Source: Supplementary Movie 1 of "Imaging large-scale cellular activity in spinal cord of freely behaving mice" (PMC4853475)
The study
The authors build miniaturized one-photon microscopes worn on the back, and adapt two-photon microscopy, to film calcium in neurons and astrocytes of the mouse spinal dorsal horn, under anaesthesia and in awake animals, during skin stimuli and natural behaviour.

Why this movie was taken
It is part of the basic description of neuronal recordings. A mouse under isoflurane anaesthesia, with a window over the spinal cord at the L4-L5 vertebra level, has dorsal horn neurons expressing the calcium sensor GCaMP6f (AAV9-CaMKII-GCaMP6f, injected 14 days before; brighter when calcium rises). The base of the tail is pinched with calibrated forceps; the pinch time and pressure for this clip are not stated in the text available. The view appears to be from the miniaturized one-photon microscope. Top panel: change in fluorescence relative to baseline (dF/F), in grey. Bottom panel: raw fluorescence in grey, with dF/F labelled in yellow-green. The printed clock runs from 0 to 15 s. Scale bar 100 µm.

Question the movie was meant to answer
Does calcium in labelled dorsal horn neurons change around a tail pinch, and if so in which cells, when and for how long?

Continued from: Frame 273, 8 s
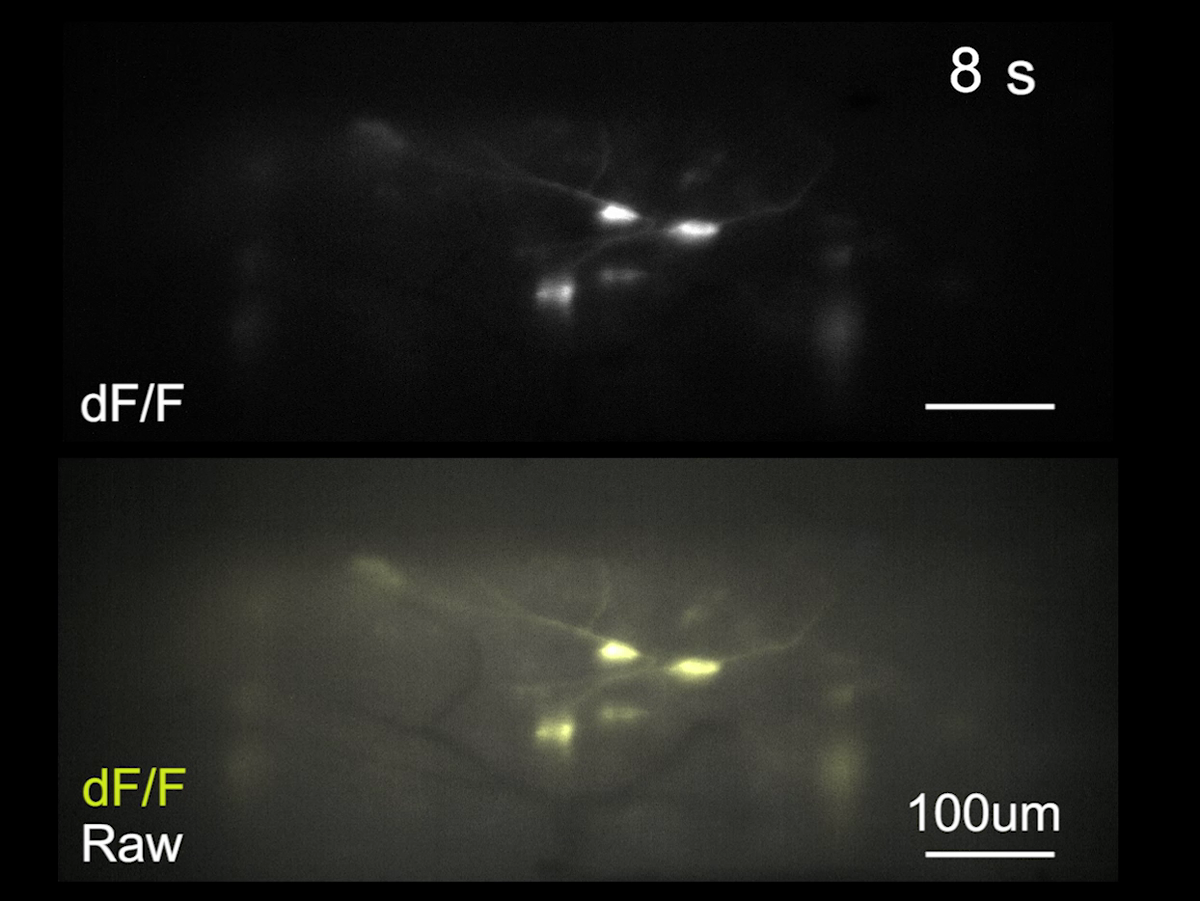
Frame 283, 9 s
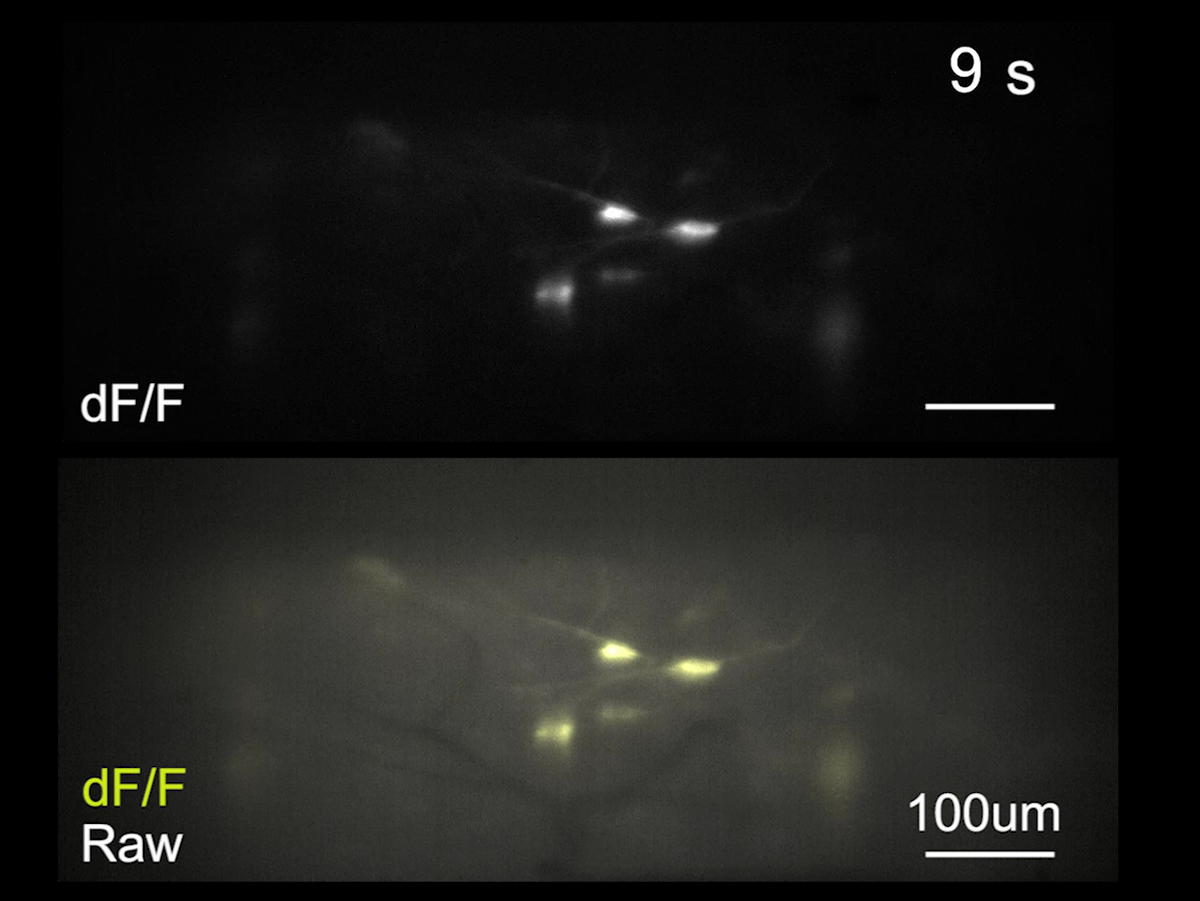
Calcium keeps falling in the active dorsal horn neurons, now clearly in the branch-point cell as well, probably because entry has dropped below removal since the pinch label disappeared. Over a few tenths of a second the elongated cell drops out of saturation and regains internal shading, and the branch-point cell's saturated core shrinks. Residual firing could still be slowing their decline.

The haze and fine processes fall fastest. About 0.7 s after the label, the process leading toward the distant patch, the bent process and the curved strand keep only about a third of the signal they had at its end, against roughly two thirds in the cell below and the elongated cell. The hazy patch below the paired cells is dim, yet it falls as slowly as the somata, so a weak starting signal does not explain the order. Faster clearance from thin neurites, or an earlier loss of activity in them, fits better, although fading haze overlying the processes adds to their decline.

The cells stay in place, and the forked vessel keeps its contrast while the curved one softens. This smooth, widespread decline fits falling calcium better than refocusing. It is still too early to separate slow GCaMP6f decay from after-discharge.

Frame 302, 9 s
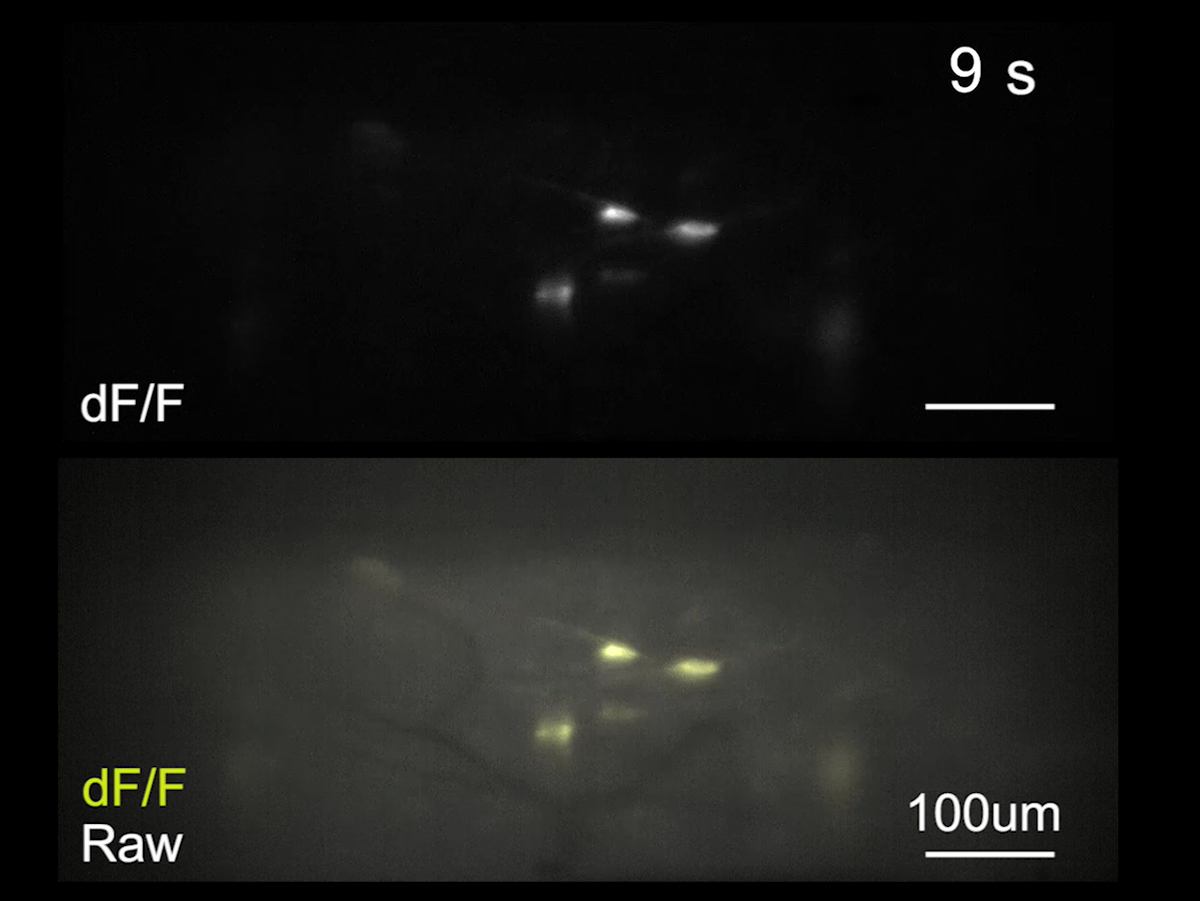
Calcium keeps draining from the responding dorsal horn neurons, with no sign of a new burst to interrupt it, so removal probably continues to outpace whatever entry remains. The fall is smooth over roughly half a second and now separates the two brightest somata. The elongated cell, below the display limit, shows graded shading, while the branch-point cell keeps a small, very bright centre. That cell may have started higher above the limit, clear calcium more slowly, or still be firing a little.

The neurites approach background first: the curved strand and bent process almost disappear, and only the part of the long branch nearest the branch-point cell stays clear. The hazy patch below the paired cells and the distant patch also fade. The cell below and the elongated cell lose the same proportion, a little over a quarter, so both halve about 1.2 s after the label, whereas the smaller elongated cell falls about twice as fast.

The cells stay in place, and the curved vessel sharpens then softens while dF/F keeps falling, so refocusing cannot account for the overall decline. The shared soma decay could be slow calcium clearance after strong firing or a brief, tapering after-discharge.

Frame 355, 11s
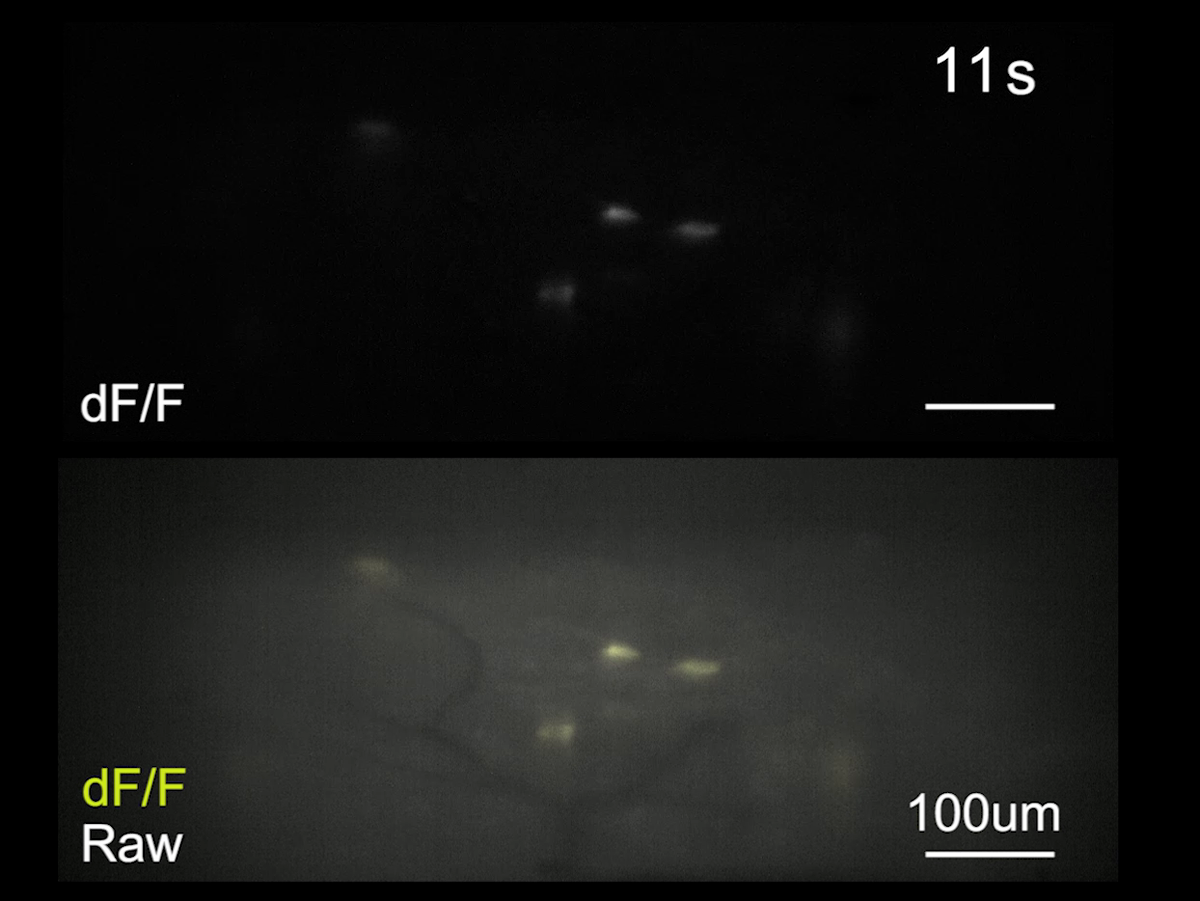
Calcium drains slowly from the core dorsal horn neurons, without a second burst, as removal outpaces any remaining entry. The branch-point cell loses its very bright centre, and it, the elongated cell and the cell below now fall at nearly the same rate, by a factor of e every 1.7 to 1.8 s. All three remain above baseline roughly three seconds after the pinch label disappeared. GCaMP6f fluorescence halves in about 0.13 s after ten spikes in slice boutons [PMC12045362], so the sensor alone seems too fast to explain this tail. Low-rate after-discharge or slow clearance of a large calcium load could sustain it; about a fifth of mouse lamina I neurons in an ex vivo preparation showed discharge outlasting a skin stimulus by several seconds [PMC5214752]. The neurites are almost gone.

The distant patch behaves differently: it nearly vanishes just before 11 s, then brightens again as a smaller spot while the core cells keep falling. It lies at the main focus of the earlier patch, so it is probably the same neuron, or part of it, becoming active again. The nearby vessel softens, then sharpens slightly, without following the spot's steady rise, which makes refocusing a weaker explanation.

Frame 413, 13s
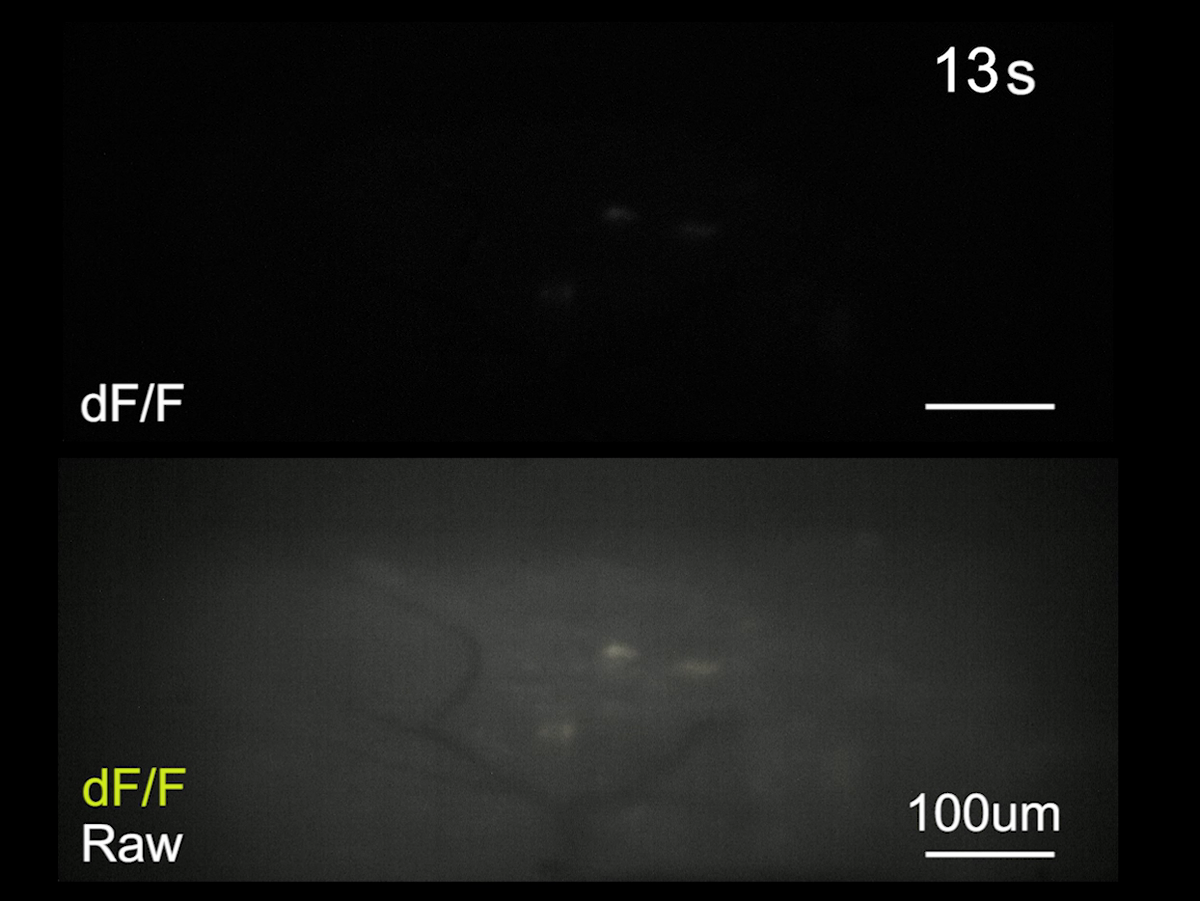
Calcium in the responding dorsal horn neurons is now returning almost to baseline, about five seconds after the pinch label disappeared. The branch-point cell, the elongated cell and the cell below fade smoothly together, leaving only weak somatic dF/F, and the hazy patch below the paired cells nearly vanishes. No new burst or newly recruited cell appears. This smooth tail could come from tapering after-discharge, or from pumps slowly clearing a large load, perhaps prolonged by mitochondria releasing calcium they took up during firing. The movie cannot separate these without a spike recording.

The distant spot that brightened late fades faster: within two seconds it drops to about a tenth of its level, close to background, while the core cells keep about a quarter of theirs. The curved vessel nearby stays distinct throughout and even sharpens, so loss of focus explains this fall poorly. That makes a brief, late calcium rise in a separate neuron more credible, perhaps spontaneous or driven by local circuits.

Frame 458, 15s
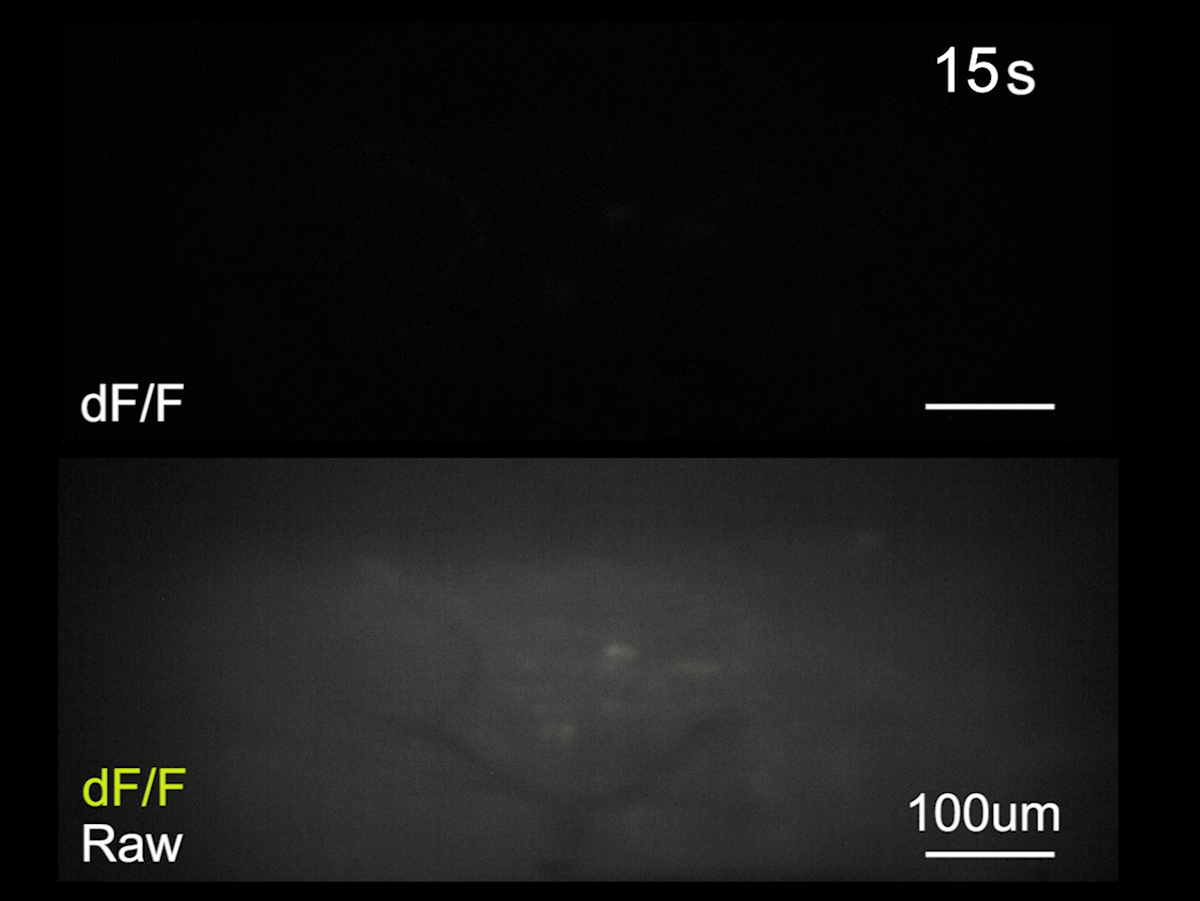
The labelled dorsal horn neurons have nearly returned to their calcium baseline. Over about a second and a half the three core somata dim together to faint traces in dF/F, and the hazy patch below the paired cells sinks into background. No new burst appears, so removal has probably almost caught up with the load from the pinch. The somata stay in place and visible in the raw image while dF/F falls, so this is mainly loss of calcium rather than of focus, although the curved vessel softens at the very end.

The brightest raw soma is the branch-point cell, the same strongly expressing neuron seen at the start. It was at baseline then, and its resting brightness did not reveal how strongly it would respond.

In this trial, diffuse signal began to rise about half a second before the label, a few cells rose within about a second after it, calcium stayed high for its six seconds, and recovery took roughly six more. Tapering after-discharge and slow calcium clearance remain unseparated.

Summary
Dorsal horn neurons receive sensory input from the skin and viscera and pass it through local circuits to reflexes and the brain. Firing admits calcium, which GCaMP6f reports more slowly than the spikes themselves. At 0 s the labelled neurons were near baseline. Diffuse signal, probably from neuropil and out-of-focus cells, began to rise at about 1.8 s, before the pinch label appeared at 2.3 s; within about a second of the label, distinct somata and their existing neurites followed. The cell below the bright neuron and the elongated cell climbed steeply through the 3 s mark until the display began to clip them. The bright neuron, which is also the branch-point cell, rose from the start but more slowly, and reached display saturation between 5 and 6 s. Weaker cells and patches rose or faded on their own schedules. The core cells stayed high until the label disappeared at 8.6 s. Haze and neurites then fell fastest and the core somata more slowly, with near-baseline signal by 15 s.

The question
Partly, though the main point is clear. Calcium rises around the labelled pinch in a subset of labelled neurons: dF/F is nearly dark at 0 s, distinct somata and neurites are active at 3 s, three somata are strong at 6 s, two remain saturated just after the label at 8 s, and only traces are left at 15 s. The core response lasts through the label's 6.4 seconds and takes roughly six more to recover. The label's accuracy is unknown, and about half of the earliest diffuse rise preceded it. One trial cannot show reliability or pain specificity, and tissue motion leaves the weaker, distant responders uncertain. Cell types are not identified, and clipping hides the true peaks.

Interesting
1. The bright branch-point cell was among the first to show a focal signal, yet the slowest of the core cells to climb, saturating after cells beside it. The raw image shows the same slow climb, so its high resting brightness does not create it by lowering dF/F. It may integrate sustained input or be released from inhibition. The slow climb is secure, its cause is not. Repeated pinches of varied duration, with targeted patch recording and NMDA-receptor block, would test this.

2. Somatic calcium outlasts the label by several seconds: the three core cells decay by a factor of e in about 1.7 to 1.8 s once unclipped, longer than GCaMP6f decay alone should explain, while haze and neurites initially fall in about 0.7 s. After-discharge, known in about a fifth of mouse lamina I neurons ex vivo [PMC5214752], or slow clearance is possible. The tail is secure, its mechanism is not. Simultaneous spike recording would separate them, and blocking mitochondrial calcium uptake in slices would test buffering.

3. The hazy patch below the paired cells is weak as 3 s begins, reaches about 70% of its peak within that second, keeps growing to 6 s, and decays as slowly as the somata. That slow decay favours a defocused neuron over neuropil. I am moderately sure of the rise but not of its source, because focus shifted. Motion-corrected two-photon volume imaging during repeated pinches would show whether it is one cell.

